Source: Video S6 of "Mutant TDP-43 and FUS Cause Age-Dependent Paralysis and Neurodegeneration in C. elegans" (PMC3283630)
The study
The authors express full-length, untagged human TDP-43 or FUS, wild type or carrying an ALS-linked mutation, in the 26 GABAergic motor neurons of C. elegans (unc-47 promoter), and test what this does to movement and to the neurons.

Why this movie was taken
It is part of a liquid culture motility assay. Age-synchronized young adults were placed in 96-well plates (20 µl and 20–30 worms per well, on a shaker at 20°C) and their motility was scored by stereomicroscope every 2 hours. This movie shows worms expressing wild type human TDP-43 after 6 hours in liquid; a companion movie shows this strain at time 0. Single greyscale view of a well, no fluorescent marker. No clock or scale bar is printed. The methods give 300 frames per second, but the file has 299 frames and its real duration is not stated, so the timing is uncertain.

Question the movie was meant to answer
After 6 hours in liquid, do these worms move, how, and how many of them?

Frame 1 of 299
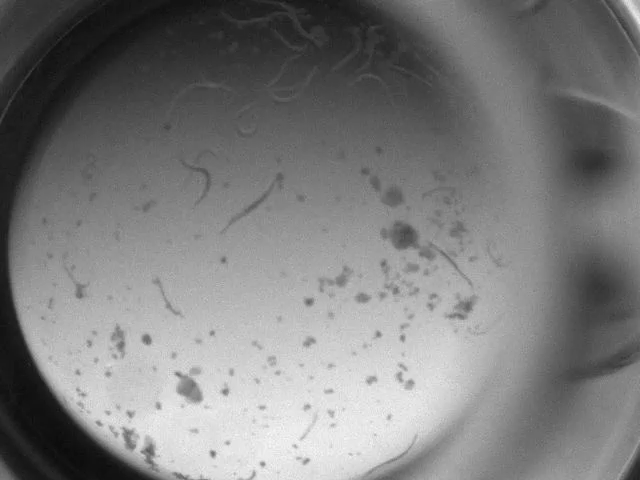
The well holds young adult *C. elegans* whose swimming depends on alternating contraction of dorsal and ventral body wall muscle. Cholinergic motor neurons excite muscle on one side, while GABAergic D-type neurons (19 of the 26 GABAergic cells) relax the opposite side. In healthy worms in liquid this gives rapid, whole-body C-shaped thrashes, roughly one to two cycles per second. Worms lacking GABA still swim, but more slowly and with smaller bends; their well-known shortening is a response to harsh touch [PMC7986531].

Here those 26 neurons carry wild type human TDP-43, an RNA-binding protein that is mostly nuclear and toxic to neurons in many models when overexpressed. Six hours of swimming places a sustained demand on the circuit, so the assay asks whether its output holds up or fails.

At this instant, many worms lie in a group near the shaded wall, several bent into arcs, one nearly a ring. The few scattered across the open floor are mostly straight or shallowly curved, among clumps that are probably bacteria or debris. Shallow postures could mean paralysis, but a swimmer also passes through a straight shape in mid-stroke, and a bent worm may be immobile. One frame cannot separate these; only changes in posture will show which worms still move.

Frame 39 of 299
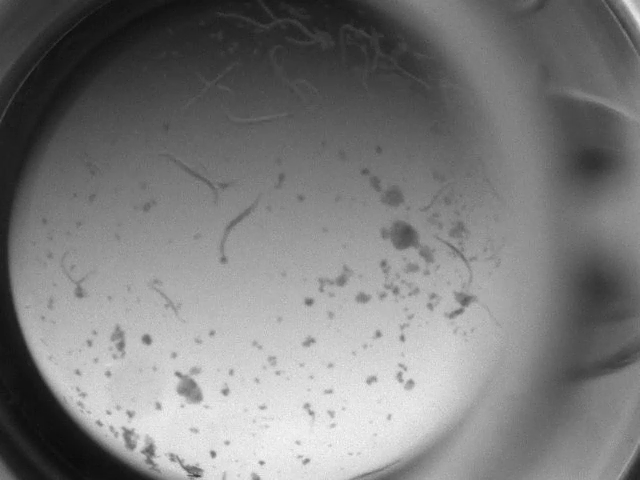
Most worms in the open part of the well are actively swimming, so their motor circuit still produces alternating bends after 6 hours. The central worm stays almost straight for about nine frames, then bends to one side and the other, and reverses repeatedly. Each bend starts at its end facing the bright wall and reaches the other end about four frames later. Its neighbour curls nearly into a ring and then opens out almost straight, and the ringed worm near the shaded wall also uncurls. These straight shapes were therefore not paralysis. Worms in the group change posture too, though their overlap prevents a count.

Side-to-side reversals alone do not prove intact inhibition, because worms lacking GABA also swim, only more slowly and with smaller bends [PMC7986531]. Vigour varies: the worm beside the large clump mostly keeps the same shallow bend, and the one against a small clump at the opposite side shifts only slightly.

Several reversals in 38 frames would be implausibly fast at 300 frames per second, so the true rate is probably much lower and thrash frequency cannot be measured.

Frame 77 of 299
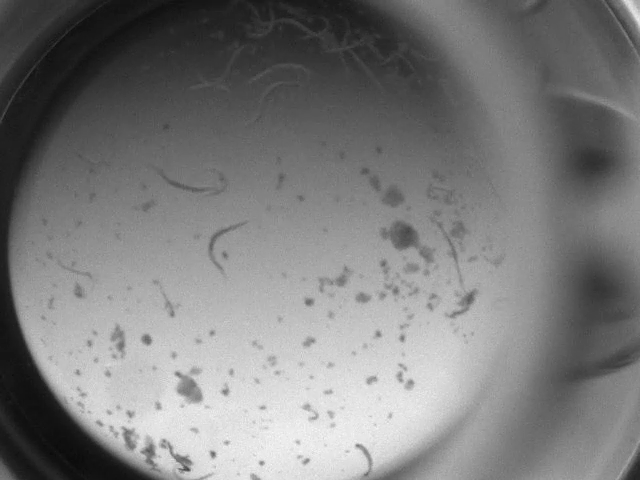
Nearly every worm that can be followed is still swimming, but the central worm's drive lapses once. After its last full bend the worm lies almost straight for about nine frames, then makes a shallow bend, passes through an S and folds into a deep C. A body straight for most of a stroke is more than a mid-stroke posture, so this is probably a short pause, though a roll that turns the bending plane edge-on could look similar. The S shape shows that bending again passes along the body, with the two ends briefly out of phase.

The worm at the bright edge of the well comes into view from a tight loop, bends to both sides, and then also stays nearly straight for about six frames before bending again.

The worm beside the large clump, which mostly held one bend before, straightens and bends to both sides, so it is not paralysed; the one against the small clump also changes shape. Two shorter, thinner worms bend as well, and are probably smaller animals or tilted ones. Swimming does not prove GABA signalling is normal, since a partial deficit could lower thrash rate or depth without stopping it.

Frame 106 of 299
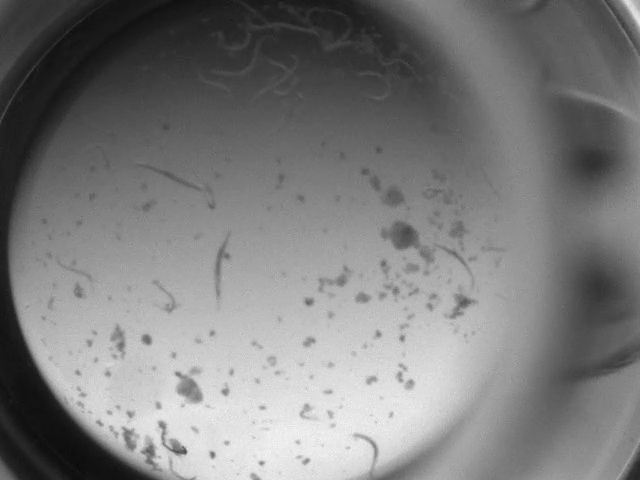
The rhythm generator in these worms is still running regularly, not merely producing movement. The central worm goes from a deep C to a bend on the other side, through a shallow S, and back to a C in roughly 14-15 frames, then begins again. The worm at the bright edge returns to its arc at about the same interval. If playback were near 30 frames per second, this would be about 2 cycles per second, close to healthy swimming, but that rate is a guess.

The central worm's later bends become shallower, and it is almost straight for the last six or seven frames. One and a half to two cycles cannot show whether this is declining vigour or another short pause.

Output is uneven between worms. The central worm's neighbour flips mainly one end from side to side while the rest stays fairly straight, and the worm against the small clump changes little. Such local bending could reflect patchy loss of inhibition, but tilt or drag from debris is equally possible. In the clumps near the wall, a paler worm attached to the same clump lashes from side to side beneath a dark, debris-laden body. The dark body shifts and folds too, but the paler worm may simply be dragging it.

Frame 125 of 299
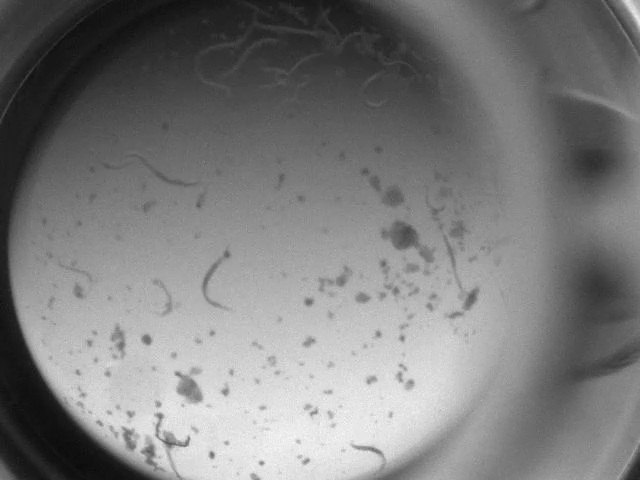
The central worm's motor circuit resumes full strokes after weakening. The worm is still almost straight for the first two or three frames, then swings into a C, across to a C on the opposite side, through an S and back to a deep C, with about 13 frames between the matching bends. Its low-bending spell lasted about nine frames in all and bend depth then recovered, so it was probably a second short pause rather than fading vigour. Bending to both sides argues against strong simultaneous contraction of dorsal and ventral muscle in this animal, though it does not exclude a milder GABA deficit.

The larger worm toward the shaded wall also reverses its bend and passes through an S. The thin worm beside the central one is more lopsided: it arcs to one side, straightens, then returns to the same arc. Unequal inhibition could do this, but so could tilt.

In the clumps, one end of the dark body flips open, so that it becomes a wide U, while the paler worm hangs and bends below it; active unfolding and a pull from the paler worm both fit. The worm against the small clump still barely changes and remains the weakest mover.

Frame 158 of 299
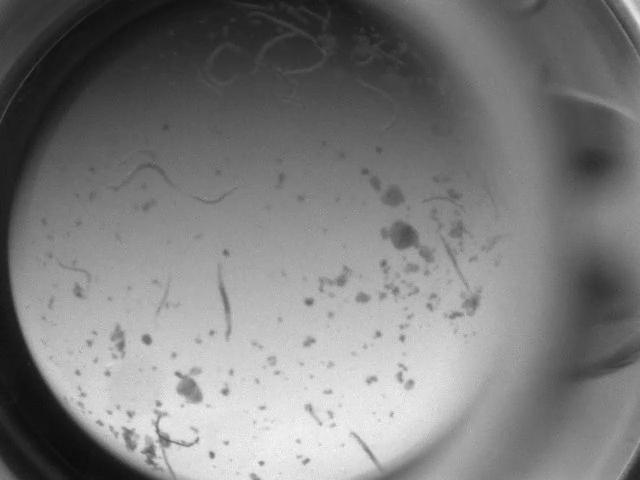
The worms' motor circuits keep cycling, and more animals prove to be active. The central worm bends from one side to the other, back, and across again, with 13-15 frames between matching bends, as before. Its last postures are shallow. The worm at the bright edge also swings from arc to opposite C, then lies almost straight for its last five or six frames, about a third of a stroke. Brief pauses in both animals would explain this better than a passing mid-stroke posture.

A thin worm appears beside the larger swimmer near the shaded wall and bends through an S into a U, probably having come into the focal plane. A much shorter worm, under half the central worm's length, flexes at a small clump and could be a larva or a tilted adult.

The dark body among the clumps mainly opens and curls one end early on, then holds its hooked shape. Entanglement explains this more simply than local loss of GABA inhibition. The worm against the small clump still bends only modestly.

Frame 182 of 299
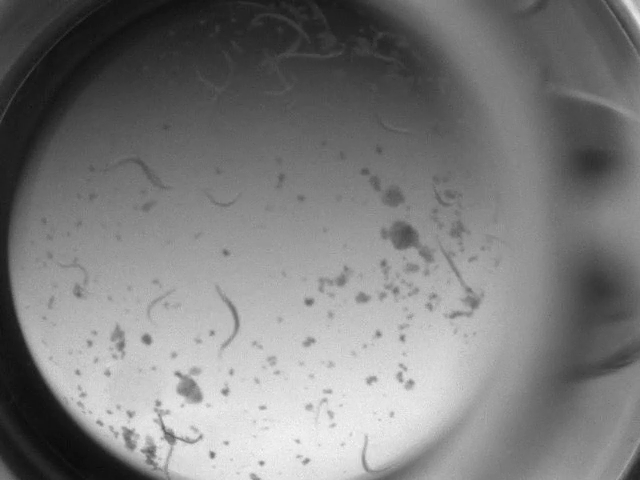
The central worm's swimming rhythm falters, then recovers at full depth. The worm makes only one shallow bend and then lies almost straight, so weak bending lasts until about frame 170. It then makes a deep C, passes through an S and forms the opposite C. Matching bends are now about 20 frames apart, against 13-15 before, so the shallow postures I left open probably were a pause. Its motor circuit and muscle can still drive strong strokes; healthy swimmers may also lapse briefly, so this need not reflect TDP-43. The bright-edge worm stays nearly straight for a similar first spell and then resumes swinging to both sides.

The thin worm beside the central one arcs to both sides, so the lopsidedness I noted earlier was not a fixed one-sided deficit. The thin worm near the larger swimmer returns to its U every 12 frames or so, showing a steady rhythm. The short worm stretches out but stays under half the central worm's length, so a larva is now likelier than a tilted adult.

The paler worm attached in the clumps reverses its bend across the dark body. The straight worm beside the large clump hardly moves here.

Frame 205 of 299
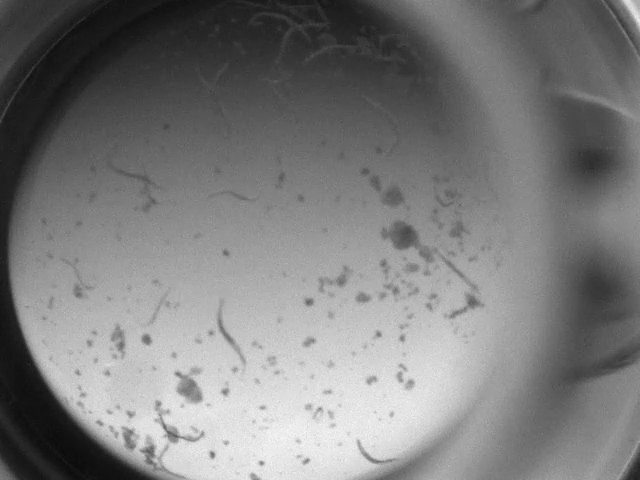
The central worm's motor circuit returns to its usual rhythm after the pause, with matching bends now about 14 frames apart instead of 20, and with strokes at full depth. Each bend still forms toward the end nearer the large free clump and shifts to the opposite end as the next bend starts behind it. In forward swimming, bends travel head to tail, so the leading end is probably the head. An ordered wave requires successive motor neurons and muscles to act in sequence, which is more than simple alternation.

The worm at the bright edge is less regular: it repeats its arch after about 12 frames, then flattens almost straight near frame 200 before curving the opposite way. The thin neighbour cycles slightly more slowly than the central worm, bending to both sides.

In the clumps, the dark body holds nearly the same V shape while the paler worm swings both ways across it. The worm beside the other large clump stays almost straight and only tilts. It bent to both sides earlier, so a pause or restraint by debris is likelier than paralysis.

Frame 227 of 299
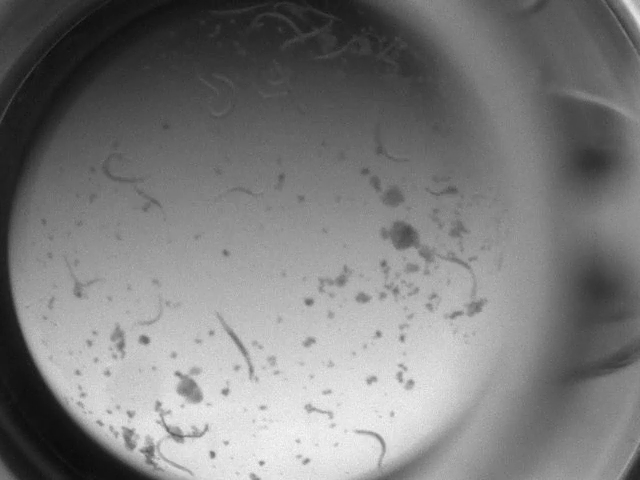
The central worm's circuit pauses again: after bending to one side, passing through an S and forming the opposite C, the worm lies almost straight for about ten frames, with no more than a trace of bending. An extended pose suggests that bending drive drops on both sides, though strong co-contraction could also straighten a worm. The body looks at most slightly shorter than in full strokes, which a tilt or a faint tail tip could also explain, so the two cannot be separated. Recurrent pauses might reflect fatigue or altered inhibition, but healthy swimmers may pause too.

The bright-edge worm still repeats its bends about every 15 frames, so this is not a well-wide slowdown. The worm beside the large clump curves again, supporting a pause rather than paralysis, but then holds that one-sided arc without completing a stroke.

The larger swimmer and both thin worms keep bending. In the clumps, the dark body still holds its bend while the paler worm swings. The worm against the small clump is slow rather than still: over some twenty frames its S opens into a V against the clump. Restraint and weak motor output remain hard to separate in these two.

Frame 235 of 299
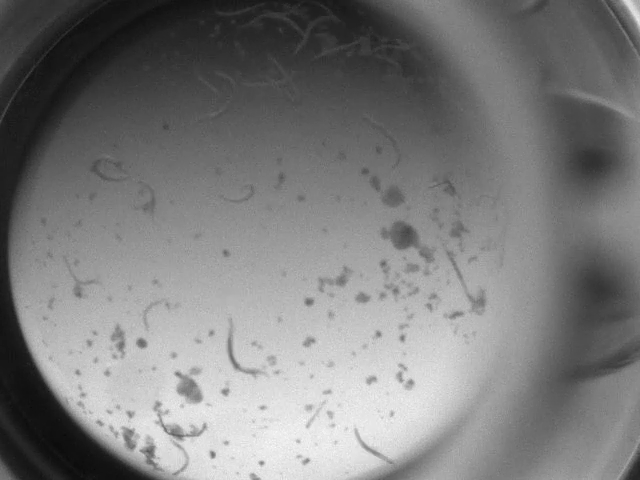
The central worm's motor circuit comes out of its pause with a full stroke. From a shallow bend, the worm curves the opposite way first at the end nearer the large free clump, passes through an S, and within about eight frames the bend has deepened and spread to mid-body. Again that end leads, so it is probably the head of a forward swimmer. Recovery after yet another pause argues against progressive exhaustion over this short recording, though not against a milder GABA deficit.

The bright-edge worm swings from arc to opposite arc and then almost straight, while the thin neighbour also reverses its bend. The larger swimmer tightens almost into a ring, and the short worm unfolds from a hook.

The worm beside the other large clump relaxes its arc but stops at straight, still without an opposite bend; weak drive or tethering could explain this. In the clumps, the paler body flips its curve while the darker worm holds its U. The worm against the small clump stays nearly still.

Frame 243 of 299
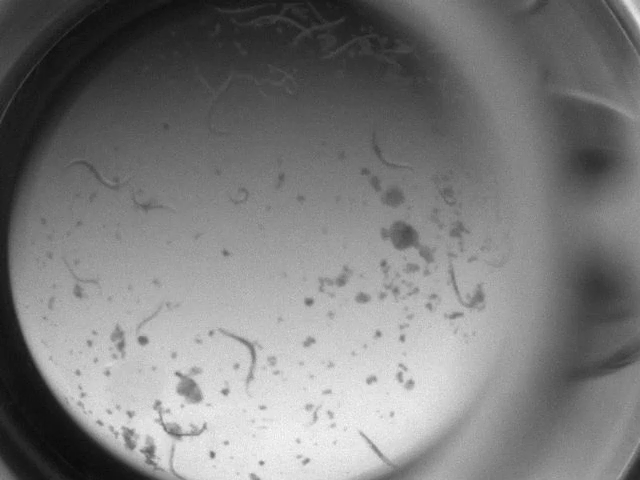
The central worm's motor circuit sustains its recovery, completing a swing to the opposite side in about eight frames, half its usual cycle. The same leading end curves first, making an S, before the opposite bend deepens at mid-body. This again fits muscle activation travelling along a forward swimmer.

The thin neighbour reverses its bend too, and the larger swimmer opens from near-ring to S. The worm above the free-floating clumps, toward the shaded wall, flips its curve, adding another animal with two-sided bending. A pale worm beyond the central one curls into a tight, nearly closed ring and holds it through most of the interval. The bright-edge worm makes only a shallow arch and then lies almost straight, so it too appears to pause. The short worm near it flexes from straight into an S.

The worm beside the other large clump now bends to the opposite side from its last arc, completing a slow reversal; tethering at a small clump, rather than a failed circuit, would explain the slowness. Among the clumps, the paler worm reverses while the dark body keeps its U; the worm against its small clump changes only slightly. Weak output remains possible in the latter.

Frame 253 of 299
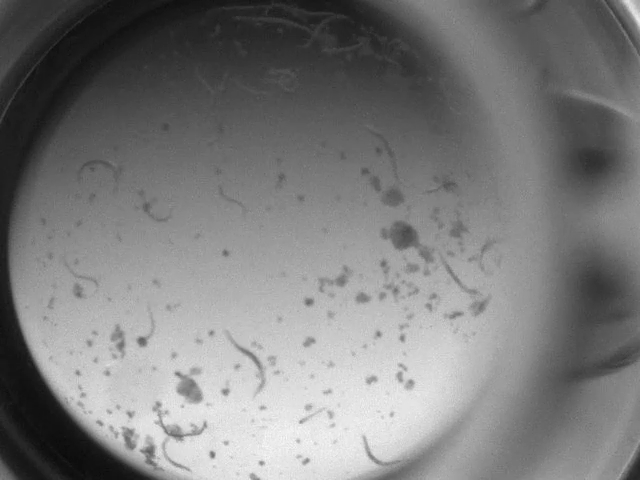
The central worm's motor circuit runs through almost a whole swimming cycle without pausing. From a C, the leading end near the large free clump turns the other way first. The opposite C is deepest about five frames later, and then the same end starts the return bend. That bend is still nearest the leading end when the interval closes, so the cycle is not quite finished at ten frames and the usual 13-16-frame rhythm probably still holds. Repeated head-first bends of both signs show that muscle activation remains ordered, though they do not measure GABA release.

The bright-edge worm, by contrast, stays nearly straight for most of these frames and curves again only at the end, a lapse out of step with the central worm. The thin neighbour reverses its arc, as does the worm above the free clumps, and the larger swimmer goes from S to arch. The ringed pale worm loosens into an open curve. The small, thin worm near the bright edge curls into a C, then stays straight for about three frames; a pause or a tilt, bending it out of view, could explain this.

The worm beside the other large clump holds its new opposite bend and then starts to relax it. In the clumps, the paler worm reverses and returns, while the dark body keeps its U, as if restrained.

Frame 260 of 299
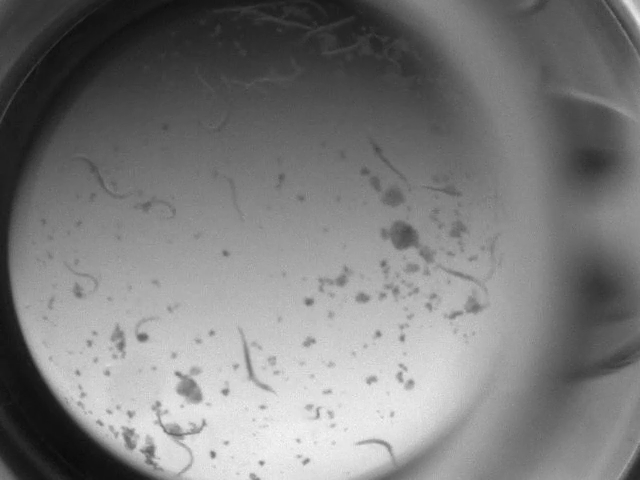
The central worm's motor circuit sends another bend along the body and starts the opposite one. The C seen near the leading end deepens toward mid-body within two frames, then shifts rearward while that end straightens and turns the other way, making an S. By the close the leading end is clearly hooked to the opposite side, about half a cycle in seven frames. Muscle activation is therefore still sequential, with no pause.

The bright-edge worm, swimming again, reverses from C to arch, the thin neighbour flips its curve, and the larger swimmer opens from arch to S. The small worm that had stayed straight flexes into a short S, so it was not paralysed.

In the clumps, the paler worm swings fully from one side to the other, but the dark U barely flexes even between the points where debris sticks. Restraint alone may not explain this; weak motor output, or a body that is not alive, is also plausible. The worm beside the other large clump straightens from its opposite bend and curves back to its first side, finishing a full but slow stroke.

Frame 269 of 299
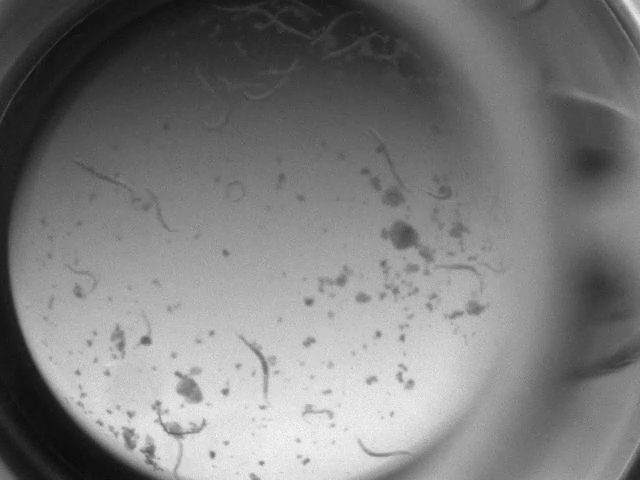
The central worm's motor circuit carries one bend rearward while starting the opposite one. The hook at its leading end moves toward mid-body within three frames. That end then turns the other way through a shallow S, and by about seven frames it is clearly hooked oppositely, half the usual cycle with no pause. By the close this bend has also moved rearward, as expected if excitation and cross-inhibition are still sequenced along the body.

The bright-edge worm also reverses its arc fully, and the larger swimmer goes from S through a U to nearly straight as its thin partner uncurls. A pale worm between these and the central one closes from a shallow curve into a complete ring and stays closed for about three frames. Strong one-sided contraction must relax the opposite side, but coiling might reflect either normal deep flexion or uneven inhibition.

In the clumps, the paler body again swings both ways while the darker U barely flexes. The worm against the small clump also stays nearly still, so both remain ambiguous.

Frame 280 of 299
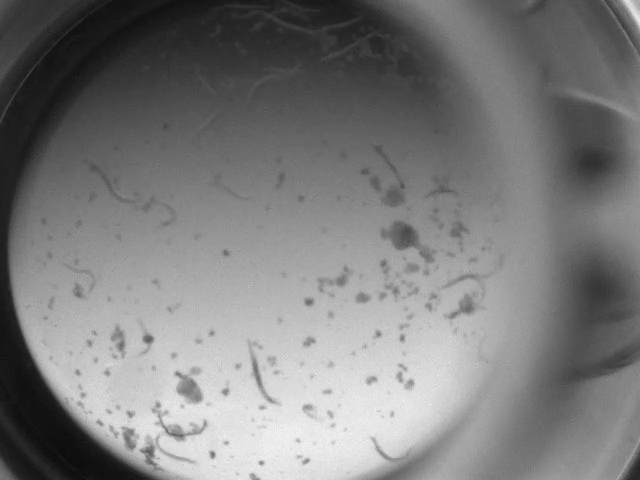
The central worm's motor circuit weakens once more instead of completing its usual cycle. Its C gives way to only a shallow opposite bend after about six frames; the body then almost straightens, and bending resumes on the same side, deepest toward one end. At its usual pace, a return stroke would have been expected by now. Lapses of this kind have returned roughly every 50-65 frames, each followed by full strokes. That suggests intermittent drive, from normal pausing or altered inhibition, more than steady exhaustion.

The bright-edge worm does not slow here: it swings from a sagging arc to a full arch and back within about 12 frames, so excitation and relaxation still alternate there. The pale worm's complete ring opens within about two frames to a shallow curve, so its coil was a passing deep flexion, not sustained one-sided contraction. The larger swimmer and its thin partner also rebend.

In the clumps, the paler worm swings into a C almost clear of the dark body, while the dark U flexes only slightly, at its ends. Restraint and weak output remain inseparable there.

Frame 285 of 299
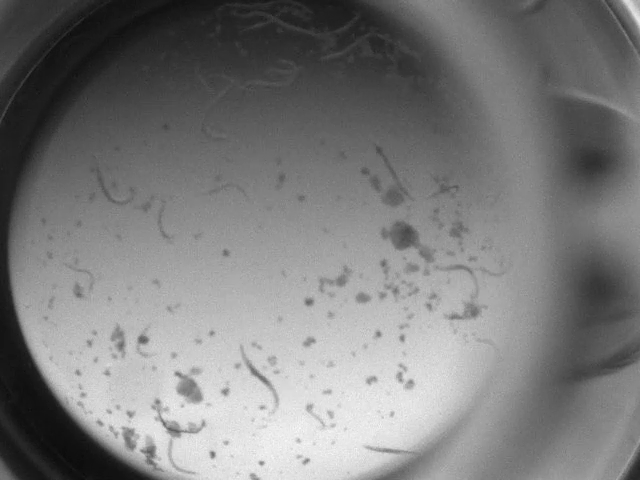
The central worm's motor circuit recovers from its latest lapse and again sends alternating bends along the body. Over the first two frames the resumed bend deepens toward one end. That end then swings the other way, and by the close it is hooked oppositely while the first bend persists toward the other end, making an S. The side that had been contracting there must have relaxed as its opponent shortened, so activation is still sequenced along the body; how much GABAergic inhibition contributes cannot be seen. This supports intermittent drive over exhaustion.

The pale worm that had coiled reverses its curve completely in five frames, showing that its deep flexion did not lock it on one side. The larger swimmer goes from a shallow S to a U, and the bright-edge worm flattens from a sagging arc to almost straight, either mid-stroke or starting a pause.

In the clumps, the paler worm shifts its bend without reversing it, while the dark U barely flexes. Two worms lie near the other large clumps: one, lying straight against a clump, hardly moves, while the other, held at a small clump, keeps a one-sided arc. The worm against the small clump across the well stays nearly still, so its weak movement remains unexplained.

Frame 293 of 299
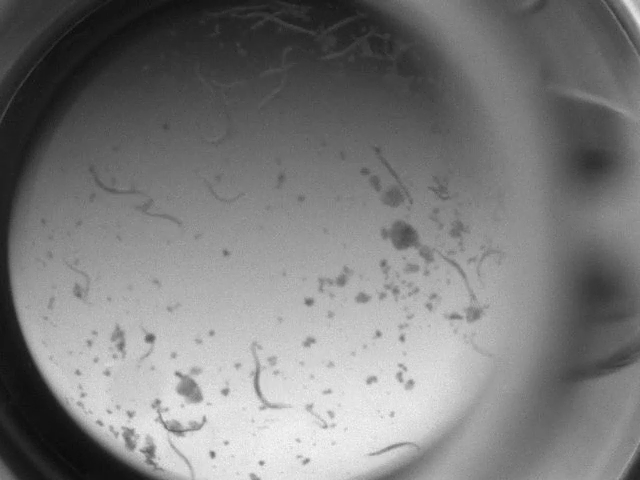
The central worm's motor circuit is back at its usual pace after the latest lapse. The S becomes a deep C within about three frames. The end that hooked first, toward the bright wall, then straightens and turns the other way, forming the opposite bend about five frames later. Bends still start at one end and spread, so muscle activation remains in sequence.

The pale worm that had coiled reverses from arch to U. The bright-edge worm stays almost straight for about six more frames and only then bends into an arch, so its flat posture was a brief pause rather than mid-stroke. The larger swimmer deepens its U and opens again, while its thin partner uncurls into an S. The short worm at its small clump sweeps its free end across to the other side, so debris does not prevent bending there.

In the clumps, the paler worm changes from C to S while the dark U barely flexes. The straight worm beside the other large clump hardly moves. After 6 hours most trackable worms swim, with a few weak movers, but GABA output itself is untested.

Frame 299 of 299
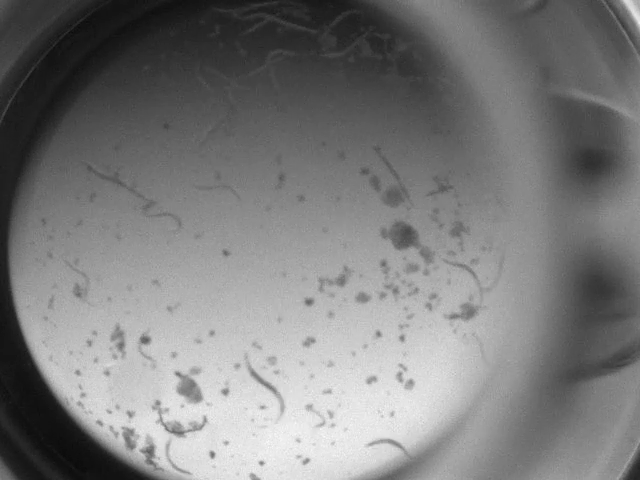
The central worm's motor circuit ends the recording in mid-stroke, still passing bends along the body. The end toward the bright wall straightens over three or four frames, then hooks the opposite way while the remaining bend fades toward the other end, leaving an S. One muscle side must relax as its opponent shortens. The pale worm that had coiled reverses from U to arch in about three frames, and the paler worm in the clumps goes from S to C beside the nearly fixed dark U.

Of the two animals beside the other large clumps, one stays straight, while the other, touching a small clump, deepens its arc.

After 6 hours most trackable worms therefore still swim with two-sided bends, and few are nearly still. Wild type TDP-43 has not abolished the rhythm here, but a milder GABAergic deficit, or a decline from time 0, cannot be judged from this movie alone.

